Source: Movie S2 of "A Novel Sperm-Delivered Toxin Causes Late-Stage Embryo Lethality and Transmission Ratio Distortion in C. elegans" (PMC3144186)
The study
The authors identify and characterise two neighbouring genes, peel-1, which acts through the sperm, and zeel-1, which acts in the embryo, and ask how each influences the offspring.

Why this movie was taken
It is part of the basic description of "peel-1-affected" embryos, meaning embryos that lack zeel-1 (zeel-1(Δ)) and were fathered by a peel-1(+) animal. Two such embryos lie side by side in one field; the right-hand one is about 2 h older than the left-hand one. The images are greyscale transmitted light (Nomarski-type in appearance; not stated for this movie), with no fluorescent marker. This is a more proximal focal plane of the same two embryos filmed in Movie S1; Movie S3 shows a wild-type embryo for comparison. Frames are 10 min apart (stated for Movie S1), starting before elongation of both embryos; 65 frames would be about 10.7 h. No clock or scale bar is visible in the supplied frames. The sex of the sperm parent is not stated for this movie.

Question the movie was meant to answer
How do peel-1-affected embryos develop over time, and do their shape, movement or tissues change, when and where?

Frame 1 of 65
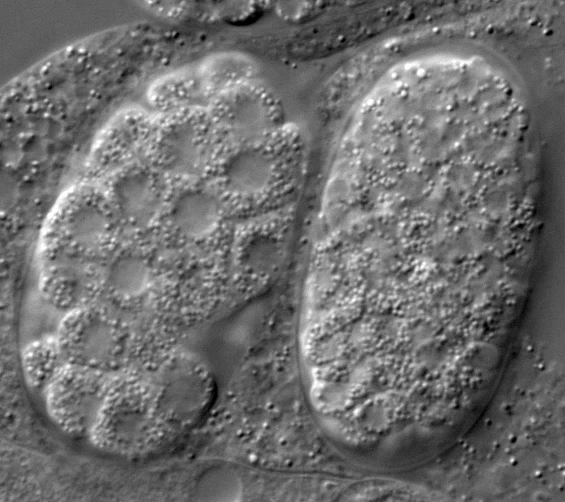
Each eggshell holds a C. elegans embryo building its tissues from a fixed cell lineage. In normal embryos, the epidermis spreads to enclose the body, then its actin bundles and myosin squeeze the embryo lengthwise into a worm. Body-wall muscle begins to twitch early in elongation and is needed to extend past about twofold. Both embryos here received a paternal peel-1 contribution through the sperm but cannot make zeel-1, so the movie asks whether, when and in which tissues development departs from this programme.

For now, both are still rounded masses of cells, with no fold or tail. The younger embryo is in the cleavage phase, probably around gastrulation: its few large blastomeres have clear, round nuclei that exclude the yolk granules, and fluid-filled spaces separate the cell mass from the shell. The embryo about 2 h older has divided into many smaller, tightly packed cells that nearly fill its shell, with small nuclei just visible among the granules, as expected late in proliferation, before elongation.

Cell division and packing therefore look broadly intact. The younger embryo's loose, lobed outline could reflect its stage, and one frame cannot show it is a defect. Without a marker, individual tissues cannot yet be identified with confidence.

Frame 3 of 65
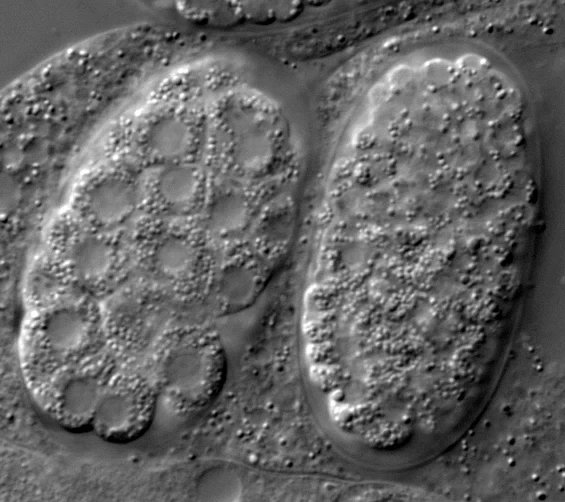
The younger embryo is still running its cleavage programme: over about 20 minutes its cells divide and reshuffle. Midway, several blastomeres show broad, irregular clear zones in place of round nuclei, as expected when the nuclear envelope breaks down and a spindle excludes the yolk. By now many crisp, round interphase nuclei fill the plane, suggesting that a round of mitosis has finished, although cells moving in and out of focus also change the count. One rounded cell beside the fluid-filled cleft keeps its large nucleus throughout, so cell cycles are not synchronous, which is normal for distinct lineages. The cleft narrows as neighbours close around it.

The older embryo's small surface cells now bulge individually, giving a scalloped margin along one end and flank, with more fluid beneath the shell. This probably reflects ordinary division and surface rearrangement; loosened adhesion is possible but unproven. Neither embryo has begun to elongate, and no clear peel-1 effect is visible.

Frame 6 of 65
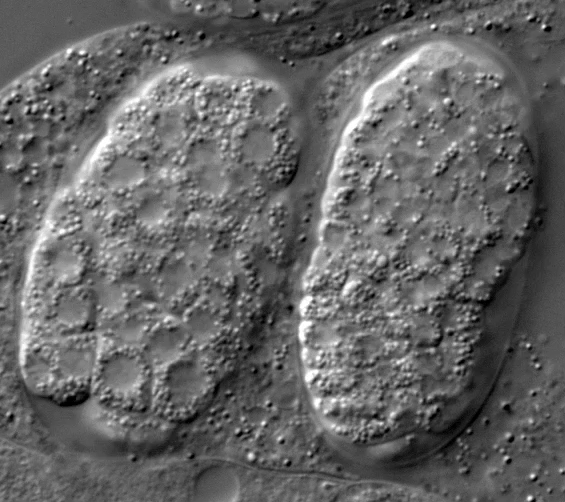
The younger embryo keeps subdividing without much growth, so its cells and nuclei get smaller while the mass tightens. After about 10 minutes its surface cells stand out as separate bulges, but by the end they have flattened into a nearly smooth margin. The cleft near one end closes as flanking cells meet along straight, shared borders. Rounding up for division, then re-adhering, probably accounts for this sequence.

The older embryo also smooths the scalloped margin noted earlier, which argues against a lasting loss of adhesion. Toward its opposite end, granules line up in transverse rows between tall cells along one flank. This could be epidermal cells elongating and intercalating, though no marker confirms their identity. Across from them a shallow indentation forms and deepens, opening fluid-filled space under the shell. It may be the first body bend before elongation, or local cell rearrangement. No clear tissue failure is visible yet.

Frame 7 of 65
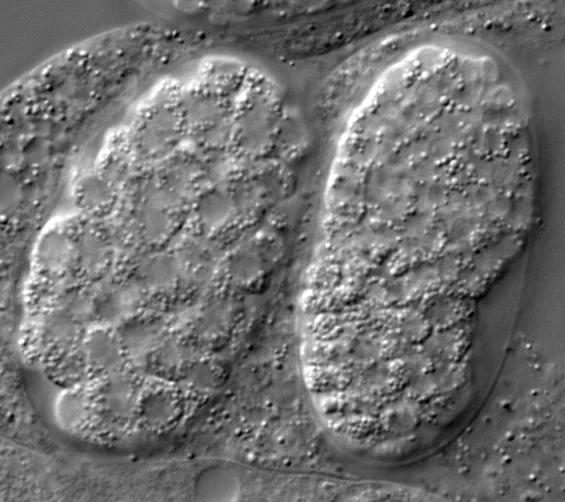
The younger embryo has entered another burst of division and cell rearrangement. Within one 10-minute interval, its smooth flank breaks into separate rounded bulges, and most of the crisp interphase nuclei at one end give way to irregular clear zones, as when many cells enter or leave mitosis close together. Dividing cells stiffen their cortex and round up, which probably loosens the surface contour again. The straight borders between the large cells at that end are also lost, and a smooth, granule-poor bulge now projects into the fluid beside a new notch. It could be a rounded cell or a bleb; one frame cannot tell. Cells shifting through the focal plane may contribute. Since the earlier scalloping resolved, this is not yet evidence of failing adhesion.

The older embryo changes more slowly. Its indentation persists and sharpens slightly, making a stable body bend more likely than a passing rearrangement. Small rounded profiles appear near the opposite end, but lengthwise elongation has not clearly begun.

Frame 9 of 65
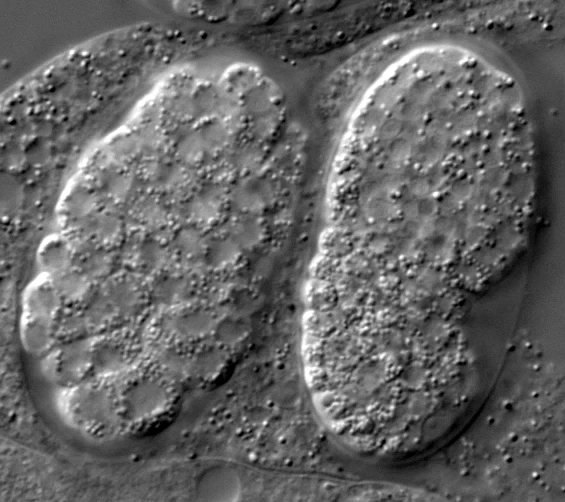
The younger embryo is coming out of its division burst: round, granule-free interphase nuclei have reappeared across much of the mass within 10 minutes, and most of one flank has flattened again. The smooth bulge left open earlier is better read as part of a rounded cell than a bleb, since a large cell with a broad clear centre occupies that site 10 minutes later. By now two cells with large nuclei lie side by side there. Re-adhesion is uneven, though: a small nucleated cell stays proud of the flank beside a pair of bulging surface cells, and a notch opens near the large-cell end. Local division or gastrulation movements could explain this without a peel-1 defect.

The older embryo keeps its indentation, now a rounded bay, supporting a sustained body bend, probably on the ventral side as it approaches the bean-to-comma stage. The opposite flank's transverse granule rows give way to small, regular bumps, perhaps from epidermal rearrangement or a focal shift. Its length hardly changes.

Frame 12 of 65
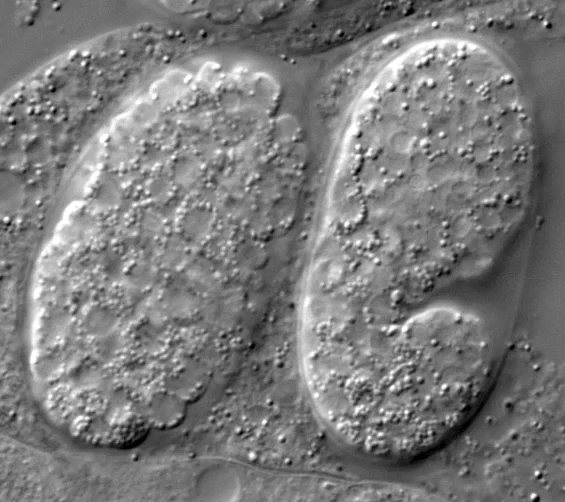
The older embryo has passed through the comma stage and is starting to elongate. Its bay narrows and cuts inward within 20 minutes, then becomes a deep cleft as the rounded tail curls up toward the head, so the body lengthens along a curve inside a shell of fixed size. The opposite flank, presumably dorsal, loses its bumps and becomes a smooth, granule-poor rim. This fits an epidermis that has spread over the body and come under actomyosin tension, which would squeeze it lengthwise. Morphogenesis is therefore starting despite peel-1 exposure without zeel-1; muscle twitching cannot be judged at this interval.

The younger embryo continues to subdivide. Rounded cells protrude at several sites, including a large one near one end after 20 minutes, yet 10 minutes later much of the adjacent flank is smooth. Bulging remains at both ends, including a granule-packed mass. The bulges keep shifting and resolving, which favours division and rearrangement over progressive detachment.

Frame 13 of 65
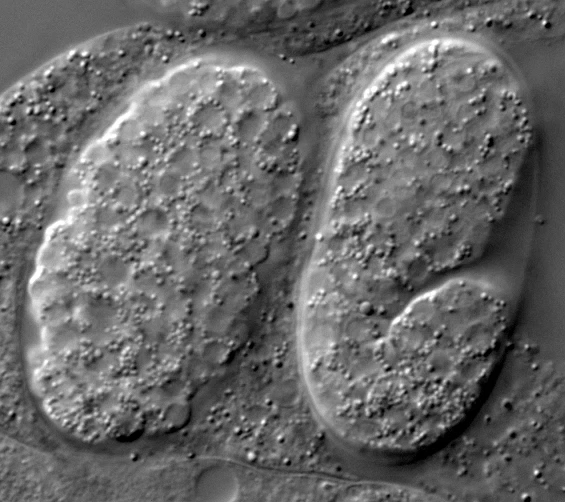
The older embryo is now clearly elongating. In 10 minutes its tail pushes further along the belly toward the head, and the cleft between them narrows and extends deeper into the fold. The front half of the body also gets thinner: its ventral flank draws away from the shell, leaving a wedge of fluid, and the granule-poor bulge at the cleft's lip is gone. Getting longer and thinner together is what circumferential squeezing by epidermal actin and myosin should produce, with volume conserved, although some rolling through the focal plane could contribute. The tail's smooth, continuous edge suggests its epidermis is intact here. It remains short of twofold, so muscle-dependent elongation is not yet tested.

The younger embryo's cells are settling again. The rounded cells at one end flatten into a nearly continuous margin and many small, clear nuclei are visible, while mid-flank scallops and a rounded cell at the opposite end remain. This again favours transient division-related rounding over failing adhesion.

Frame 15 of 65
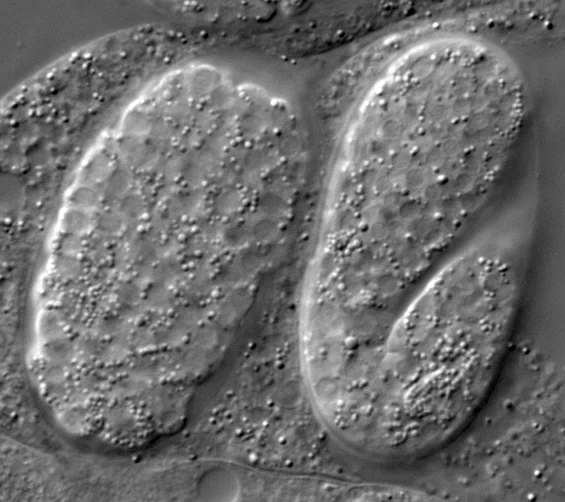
The older embryo keeps converting girth into length. Over 20 minutes its tail advances along the belly toward the head and tapers from a blunt lobe to a wedge, while the cleft becomes a long, straight slit and the front half narrows too. It is now probably near 1.5-fold, with smooth epidermal margins and no visible rupture, consistent with continued epidermal squeezing. Inside the tail half, dense granules gather around a short line: probably gut cells meeting at their apical midline, although focus may contribute. This stage still precedes the muscle-dependent step.

The younger embryo's scalloped flank persists for 10 minutes, then flattens over a row of small cells with round nuclei. The rounded cell at the far end also settles, again favouring reversible rounding. Its other end splits into two lobes around a notch, and fluid opens beside the flank facing its neighbour. Since the older embryo had similar bulges and fluid gaps about 2 h earlier, these probably reflect stage, though both embryos are peel-1-affected.

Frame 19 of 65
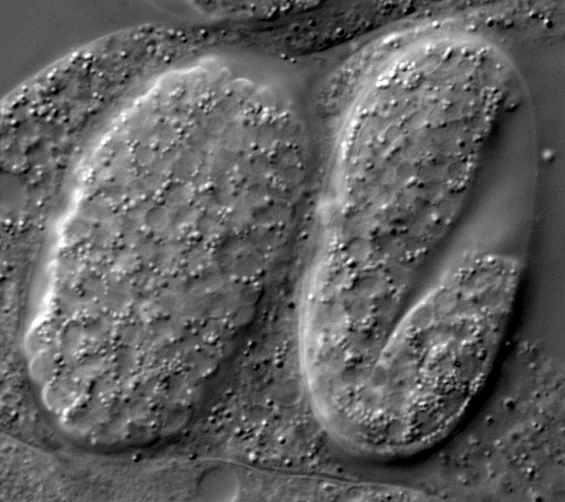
The older embryo's elongation appears to be losing pace. After a small further advance, its tail tip makes no net progress over 40 minutes; a second focal plane shows it reaching about 70% of the way up the shell, roughly 1.7-fold, then slipping back by about a tenth of the shell's length. The wild-type control embryo goes from about 1.5-fold to twofold in roughly 20 minutes. The head half still thins as its ventral flank withdraws from the shell, so epidermal squeezing may continue without matching lengthening. The dorsal flank also becomes dented at mid-body, with a small smooth bulge appearing there in the last 20 minutes, perhaps a local weakness in the epidermis or its attachment to muscle. Because the tail slips back in both planes, rolling through focus is a less likely explanation; no rupture is visible.

The younger embryo repeats its rounding cycle: flank cells bulge for about 30 minutes, then largely flatten, while small bulges persist at both ends. Its notch softens and its nuclei keep shrinking, consistent with late proliferation before elongation.

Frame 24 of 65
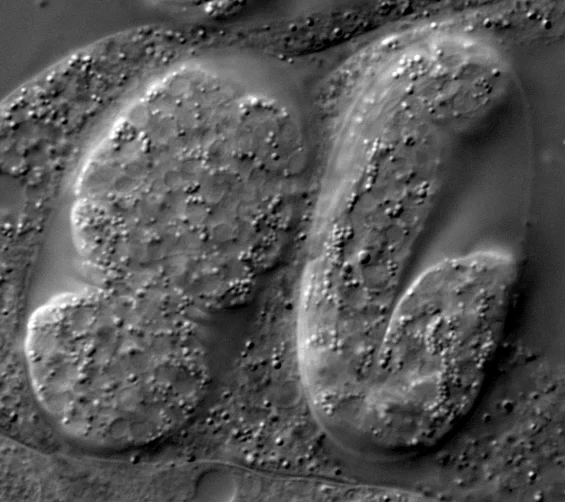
The younger embryo is beginning its first body bend. Shallow dents appear on both flanks and, within about 30 minutes, deepen into a persistent waist between a large head lobe and a smaller tail lobe, with fine creases beside one notch as if a surface layer were under tension. The wild-type control embryo passes through the same two-lobed shape, creases included, just before its one-sided bend. This is therefore probably normal early morphogenesis, with newly contractile epidermis seen from an oblique angle, rather than tissue being unevenly pinched. A granule-packed surface cell balls up beside the cleft, then merges with the larger lobe's outline; similar rounded surface cells line the wild-type waist.

The older embryo's tail tip has not advanced over 50 minutes, which strengthens the case for arrest short of twofold. Its trunk narrows and a ventral notch sets off the head as a knob; a second focal plane shows granule-laden cells bulging along that ventral head surface, where the wild-type head is smooth. Girth is lost without visible lengthening, as uneven epidermal contraction could cause, though rolling may add to the thinning; no cells visibly escape from either embryo.

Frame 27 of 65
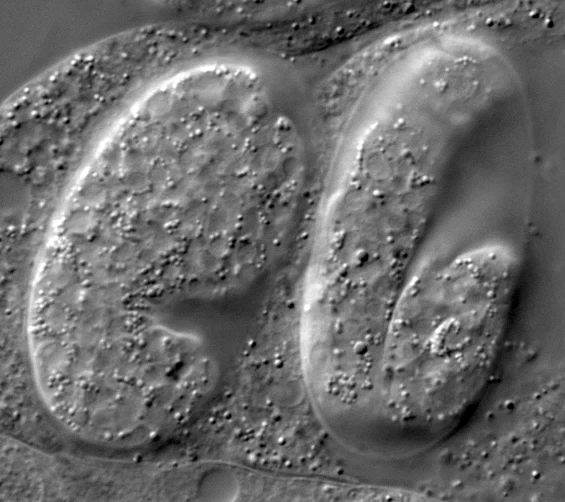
The younger embryo has reached the comma stage, with a one-sided, presumably ventral bend. Its outer notch goes soft, then within the last 10 minutes is replaced by a smooth, continuous flank, while the opposite cleft deepens and frees a tail lobe. The wild-type control switches from a two-sided waist to a one-sided bend just as fast, probably by rolling to show its side. Like its older neighbour, this embryo starts morphogenesis without obvious tissue failure.

The older embryo's tail tip still hardly advances, now for about two hours since roughly 1.5-fold, which makes arrest before twofold more convincing. Its rear bend draws away from the shell and fluid fills the gap; the same gap opens in a second focal plane, so the body is probably shortening along the shell as well as tilting. The head blurs here, so its apparent thinning is unreliable. The dorsal step persists, consistent with a local weakness in the epidermis or its attachment to muscle. Granules in the tail half form a compact curved cluster, perhaps the gut midline viewed obliquely.

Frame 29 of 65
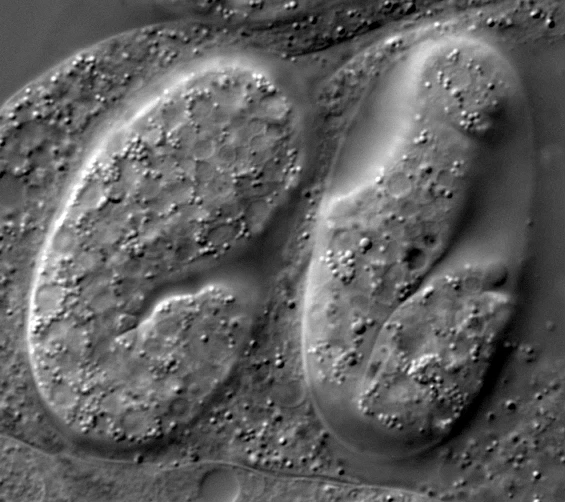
The older embryo now changes shape without lengthening, as if tension along its body were unevenly held. Its dorsal step turns into a steep shoulder, mostly in the last 10 minutes: the body in front swings away from the shell, leaving a fluid pocket, while the trunk behind stays pressed against it. A crease also sets off the head as a knob. The tail lobe broadens and its tip pulls back slightly, with a small smooth bulge now beside it. Squeezing by epidermis that is poorly coupled to weak or detached muscle could do this; the shoulder is also present in a second focal plane, so rolling alone does not explain it. Dark, round profiles appear along the ventral trunk; they may be vacuoles or dying cells. No tissue visibly spills out here, but in the second plane small rounded bodies already sit beside the ventral head.

The younger embryo is still in productive morphogenesis. Its tail lobe curls forward and its cleft narrows into a curved furrow, with a smooth dorsal rim, matching the older embryo's stage about 2 h 40 min ago.

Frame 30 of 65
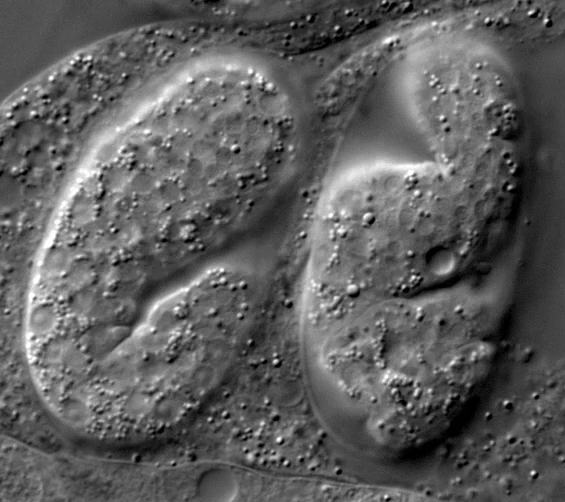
The older embryo's body is now buckling: in 10 minutes its dorsal shoulder collapses into a deep notch, the front part is pushed against the ventral side of the shell, and the trunk behind becomes short and broad, nearly spanning the shell. A trunk that widens instead of lengthening suggests that circumferential squeezing is failing locally while neighbouring epidermis still pulls, perhaps because epidermis or its attachment to muscle has given way. Rolling or a brief muscle-driven bend caught in one frame could contribute, so this must persist to count as collapse.

Beside the cleft, where the trunk showed dark round profiles, a large, smooth sphere appears; its relief is opposite to that of the granules, so it is probably a fluid-filled vacuole, consistent with cell damage. Tissue remains continuous around it, with no visible spill.

The younger embryo still elongates: its cleft straightens and deepens while its tail tapers to a wedge, as the older one's did earlier.

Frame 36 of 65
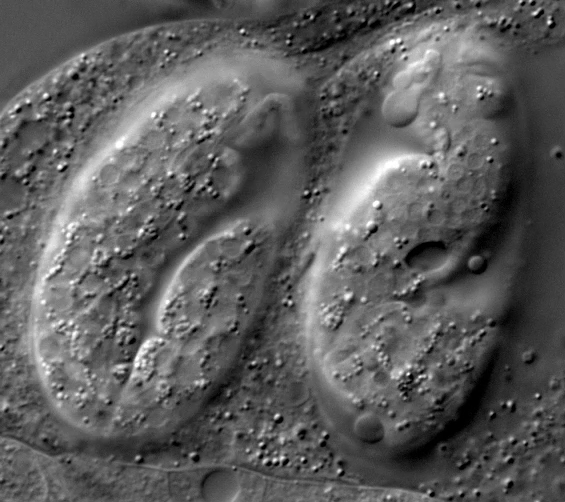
The older embryo is now degenerating rather than merely stalled, and seems to have stopped moving. Its dorsal notch has lasted the full hour and its posture barely changes between frames, whereas the wild-type control past twofold shifts posture in every 10-minute interval. That rules out a brief muscle-driven bend and suggests paralysis, though small twitches would be missed. The presumed vacuole beside the cleft swells and then flattens into an oval, while a separate smooth sphere lies in the cleft from about 10 minutes on. Breakdown at the head is later and faster: within one 10-minute step a cluster of smooth lobes appears on its dorsal side, and by the next a large rounded bulge hangs into the fluid. Another sphere appears under the shell at the tail-bend end. These are probably blebs or cells escaping through ruptured epidermis.

The younger embryo lengthens its tail lobe as its cleft extends, and a thin, granule-bearing strip reaches alongside the head. In the last 10 minutes the tail looks blunt here, but a second focal plane shows its tapered tip still advancing beneath the head, so it has left this plane and the embryo is nearing twofold. Progress is slow: an hour since about 1.5-fold, against 20 minutes in wild type. Granule-laden cells bulge from the ventral head in both planes, where the wild-type head is smooth, suggesting locally weak epidermis. The folded strip beside them could be head surface or tail tip.

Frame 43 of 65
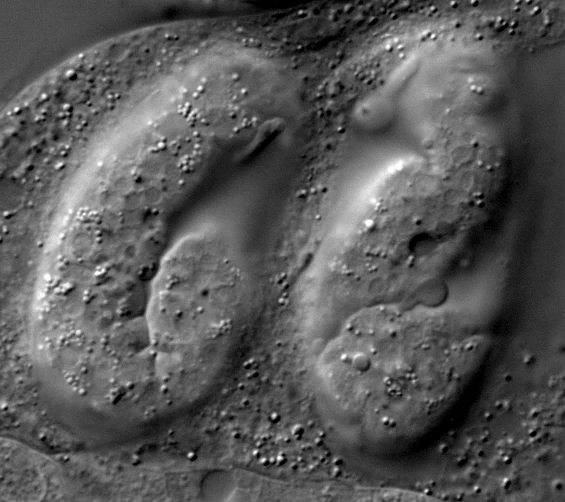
The younger embryo now follows its neighbour into failed elongation. In this plane its tail keeps a tapered tip reaching along the belly for about 30 minutes, then becomes a blunt, rounded lobe, leaving a widening fluid gap below the head. A second focal plane shows the tip first reaching the underside of the head, close to twofold; the tail's main lobe then draws back while its far end thins to a narrow finger. Its rear bend also pulls away from the shell in both planes, as the older embryo's did, so the body is truly shortening rather than tilting. Epidermal squeezing is apparently no longer being converted into length. The fold beside the head persists and sharpens, but it could be a local surface defect or part of the thinned tail tip. In the last 20 minutes dark, round profiles cluster along the ventral trunk, as in the older embryo about 2 h 20 min earlier, suggesting a shared, stage-linked breakdown.

The older embryo keeps deteriorating. Its dorsal head lobes resolve into a sphere on a stalk, probably a bleb or extruded cell still tethered. The trunk vacuole shrinks while a sphere in the cleft enlarges, and the rear rounds into a lobe set off by a crease, with no recovery of length.

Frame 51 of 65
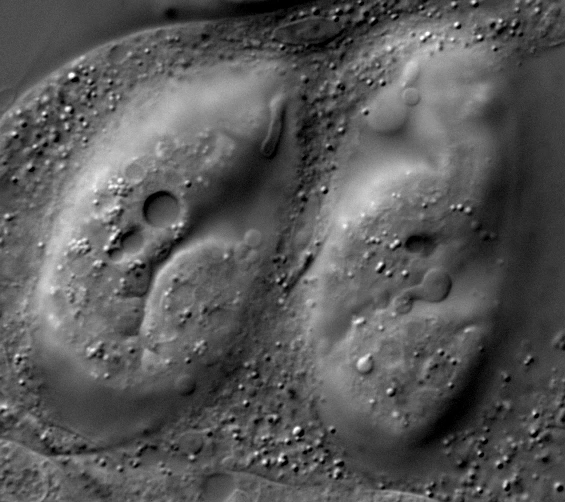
The younger embryo is now breaking down internally. Two smooth, sharp-edged vacuoles appear within 10 minutes where dark profiles had clustered along the ventral trunk, and both swell over the next 20 to 30 minutes. The one nearer the head keeps enlarging, while the other later shrinks and distorts, much as the older embryo's did. The first vacuoles arise about 2 h 20 min apart, the same lag as the dark profiles and close to the 2 h 40 min between the two embryos' body bends, which points to a trigger tied roughly to developmental stage. In other work PEEL-1 helps form a cation channel that makes cells swell (PMC12136403), so necrotic swelling is likely. The excretory cell, born ventrally near the pharynx (PMC7557474), is one candidate, but two separate vacuoles suggest more than one cell.

Surface damage follows: a small sphere appears at the tail lobe within about 20 minutes and becomes a cluster, and another emerges near the rear bend, probably blebs or extruded cells. A second focal plane shows the dorsal head surface crumpling and splitting early in this period, then sending out a stalked bleb by about 8 h. The tail never resumes its advance and the posture nearly stops changing, as it did in the older embryo. The rod beside the head persists, its tissue still uncertain.

The older embryo shows no recovery; tethered spheres persist at its head and cleft.

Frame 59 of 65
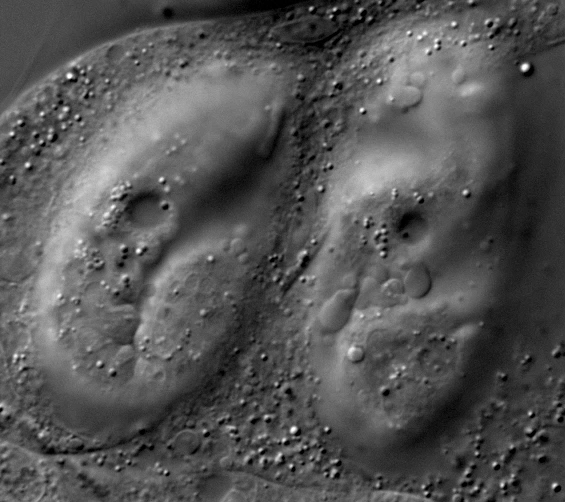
Both embryos keep deteriorating, with no recovery of length or movement in either. In the older one, a large, smooth, teardrop-shaped body appears within 10 minutes where the crease behind the trunk meets the opposite flank. It persists for over an hour on a narrow neck, so it is probably cytoplasm or a cell squeezed through a gap in the epidermis rather than a passing bleb. The sphere already in the cleft becomes several lobes, one holding granules, which suggests that cell contents are also escaping. The trunk vacuole, which had shrunk, rounds up and enlarges again after about 40 minutes, though focus may contribute.

The younger embryo's large vacuole stays round for about 50 minutes, then distorts and blurs, while its smaller partner fades. Partial collapse is possible, but the rod beside the head also blurs, so a shift in depth is at least as likely. It stays round longer than the older embryo's first vacuole did, so the two embryos match better in when breakdown begins than in its later course.

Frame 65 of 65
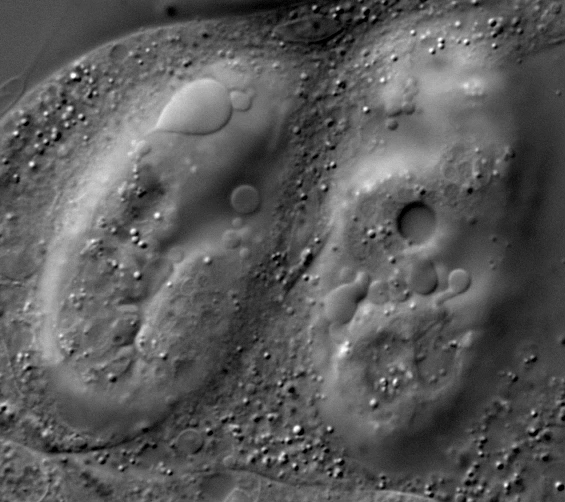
The younger embryo's head now loses surface integrity in this plane too, along its dorsal side, where a smooth bleb balloons out on a neck within 10 minutes. Ten minutes later a sphere hangs there on a thin tether, then several spheres line up beside new swellings nearer the flank. By about 50 minutes a large teardrop tapers back to the same region. Repeated outflow from one place suggests internal pressure pushing cytoplasm or cells through a persistent epidermal gap, with individual blebs rounding off, detaching or merging. Another sphere appears in the cleft and drifts outward. The trunk vacuole loses its outline here, but a round vacuole at about the same place comes into focus in a second plane, so it has probably shifted in depth rather than collapsed.

The older embryo's vacuole keeps enlarging and sharpening, a new stalked sphere forms in its cleft, and the second plane shows a large vacuole growing inside its head. Taking both planes together, dorsal head breakdown began at about 5.7 h in the older embryo and 7.5 to 8 h in the younger, a lag similar to that of the vacuoles. Both started morphogenesis, then stalled near or before twofold, stopped changing posture and degenerated, consistent with failing epidermis, muscle or their attachment; unmarked tissues cannot show which fails first.

